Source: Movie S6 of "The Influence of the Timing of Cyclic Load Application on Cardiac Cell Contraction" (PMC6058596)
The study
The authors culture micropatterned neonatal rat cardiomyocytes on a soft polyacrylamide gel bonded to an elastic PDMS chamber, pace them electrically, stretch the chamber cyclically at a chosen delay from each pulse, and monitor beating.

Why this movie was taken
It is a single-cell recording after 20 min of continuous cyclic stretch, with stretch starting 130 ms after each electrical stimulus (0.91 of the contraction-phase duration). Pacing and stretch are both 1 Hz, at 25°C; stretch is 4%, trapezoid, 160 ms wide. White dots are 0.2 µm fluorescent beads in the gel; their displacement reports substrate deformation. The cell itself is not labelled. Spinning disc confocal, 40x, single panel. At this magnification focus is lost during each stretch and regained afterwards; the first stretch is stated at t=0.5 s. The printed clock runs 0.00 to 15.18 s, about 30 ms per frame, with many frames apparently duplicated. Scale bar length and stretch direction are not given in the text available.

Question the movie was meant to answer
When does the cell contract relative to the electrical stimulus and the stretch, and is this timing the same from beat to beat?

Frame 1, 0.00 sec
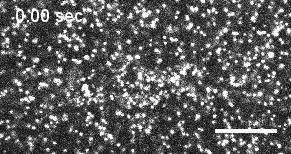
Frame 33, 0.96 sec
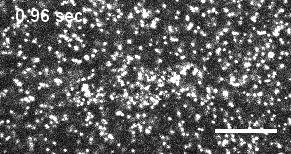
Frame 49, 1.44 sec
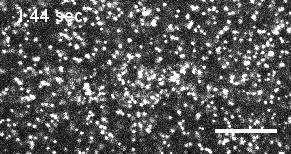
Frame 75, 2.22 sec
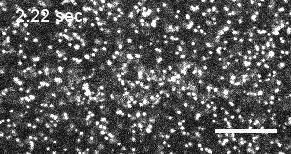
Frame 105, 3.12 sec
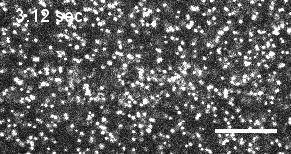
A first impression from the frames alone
The irregular beating fits a cell with its own rhythm, slightly faster than the pacing and reset by captured pulses. Seen: taking onset times from the notes, the interval from the previous visible contraction to each of the eleven later early beats is 0.64-1.13 s, mean about 0.84 s, against a stretch period of about 0.99 s. Known: a pacemaker faster than its stimulus cannot be held by it, because it fires first in many cycles. Inference: this one rule would produce the early beats, the unanswered pulses and the double beats without a separate stretch-triggered event each time. The in-step beats would be cycles whose spontaneous interval happened to be long. The caution is that onset measured from the last stretch is about equally variable (0.48-0.76 s, mean about 0.61 s), so the visible data do not separate a free-running rhythm from a loose after-effect of stretch.

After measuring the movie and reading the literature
Early heartbeats fit self-pacing, but stretch timing too
In one paced and stretched rat heart cell, 12 of 20 visible beats came before the electrical pulse, and the pulses it ignored were those arriving too soon after its own beat, but 15 seconds of film cannot tell whether the early beats come from the cell's own clock or from a delayed effect of the stretch.

The decisive test, this cell with pacing and stretch both off, does not exist in the movies or figures I opened, so its own rhythm is inferred. And the test of 'slightly faster than the pacing' failed to establish it.

This heart cell gets an electrical pulse about once a second and a stretch 130 ms later. After 20 min it often contracts before the pulse. I recovered contraction from inward bead motion at the cell's two ends; it matches Fig 5C. Of 20 visible beats, 12 are early. The first reader's numbers hold: 11 early beats follow the previous beat by 0.61-1.11 s (mean 0.83) and the last stretch by 0.49-0.79 s (mean 0.63), with equal relative spread, 0.17.

The refractory part is well supported in this cell: all 7 pulses arriving 277 ms or less after a beat show no response before focus is lost, and all 8 arriving at 307 ms or more are answered (two truncated beats added by eye). This ordinary property explains ignored pulses and double beats whatever starts the early beat. The paper already explains double beats by the cell having begun to relax.

The own-clock part is undecided. Long spontaneous intervals are cut off by answered pulses, so the mean of those seen is too short. Censoring gives 0.91 s (95% CI 0.82-1.03), which includes the 0.987 s period. A noisy rhythm of about the pacing period would suffice. Reset and stretch-delay models fit equally (39.88 v 39.65), the free coefficient is midway at 0.55, and both simulate the event counts.

Evidence outside the movie pulls both ways. Across 17 cells read by eye from Fig S1A, the lead over the stretch grows one for one with stretch delay while the lead over the pulse stays flat; this opposes one fixed stretch delay shared by all cells. But pacing alone for 20 min gave no early beats in the one cell shown (Fig S2B), nor did 1 min of stretch in Videos 2 and 4, where a 1-px contraction would have been detected. Both other 20-min movies show early beats. So any clock must be strengthened by stretch.

The source plots these data and suggests that stretch interferes with stochastic spontaneous beating. Resetting and refractoriness in paced cardiac oscillators are described in PMC12900431. What remains is a modest quantitative addition from one cell: a refractory boundary, a corrected interval, and proof that the movie cannot choose. Unpaced recording or a changed stretch delay in one cell would decide.

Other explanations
1. Each early beat is a loose delayed after-effect of the last stretch or its release (0.72 s, SD 0.18, censored), plus refractoriness: about 25%. For: equal likelihood in this movie, also when only the same 11 early beats and 4 beat-free cycles are compared (1.08 v reset 1.27); raw slope of interval on lag 0.76, r 0.67; early delays not uniform in the visible window (KS p 0.002). Slope and KS are weak: truncation by pulses alone gives a median slope near 0.5 in reset simulations (earlier beat list), and a reset clock also clusters in phase. Against: Fig S1A slope, unless each cell has its own delay; 4 cycles with stretch but no early beat.
2. Mixture, a spontaneous clock advanced by stretch: about 15%, nearest the fitted 0.55; not separable with 11 intervals.
3. Hidden beats change intervals: if the paper's hand-drawn beat near 9.7 s is real, reset mean is 0.89 s, CI 0.79-1.00 and the like-for-like fit is 0.97 v 1.08, still a tie. A check's stretch figures for hidden-beat variants used the wrong stretch and are withdrawn.
4. Drift or focus artefact: about 2%. The slow y relaxation after stretch differs in shape from the dipole, and Fig 5C shows the same beats.

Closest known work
PMC6058596 (source, opened) is nearest: same data, double beats explained by relaxation, stochastic spontaneous beating suggested in words. Left as new: the 277/307 ms boundary, the censored interval, and the demonstration that this movie cannot separate the two timers.
PMC12900431 (passages opened): stem-cell heart spheroids under periodic optogenetic pulses; phase-response curve, entrainment, modulated parasystole with refractory period. Same dynamics, far stronger; no stretch, not single rat cells.
PMC5797104 (passages opened): theory of mechanically driven heart cells; spontaneous, bursting and entrained regimes, about 15 min to pace. No competing electrical pulses in the passages read.
PMC9541716 (passages opened): stretch and release each transiently raise spontaneous rate in rodent cultures; fits either reading.
PMC8178324 (listing only): interval spread in isolated cells.

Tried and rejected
Exact patch tracking was too slow. PC1 of the raw flow mixed in refocus artefacts, so end-to-end shortening was used. The first model fit missed two pulse-locked beats and seemed to favour reset (38.18 v 39.62); with them restored the preference vanished, so it is withdrawn. PC1 was a poor readout for Videos 2 and 4 (33-41% of variance); the slow bump it showed in Video 2 is not in the shortening trace. Early beats grow commoner later (3 of 7 then 8 of 8 cycles, Fisher p 0.026), but the split was chosen after looking and is not claimed. Simulated likelihood-ratio ranges of the two models overlap: the movie lacks power. The Fig S1A regression uses points read by eye, different cells and time scaled by each cell's contraction time. One paper id was unavailable.

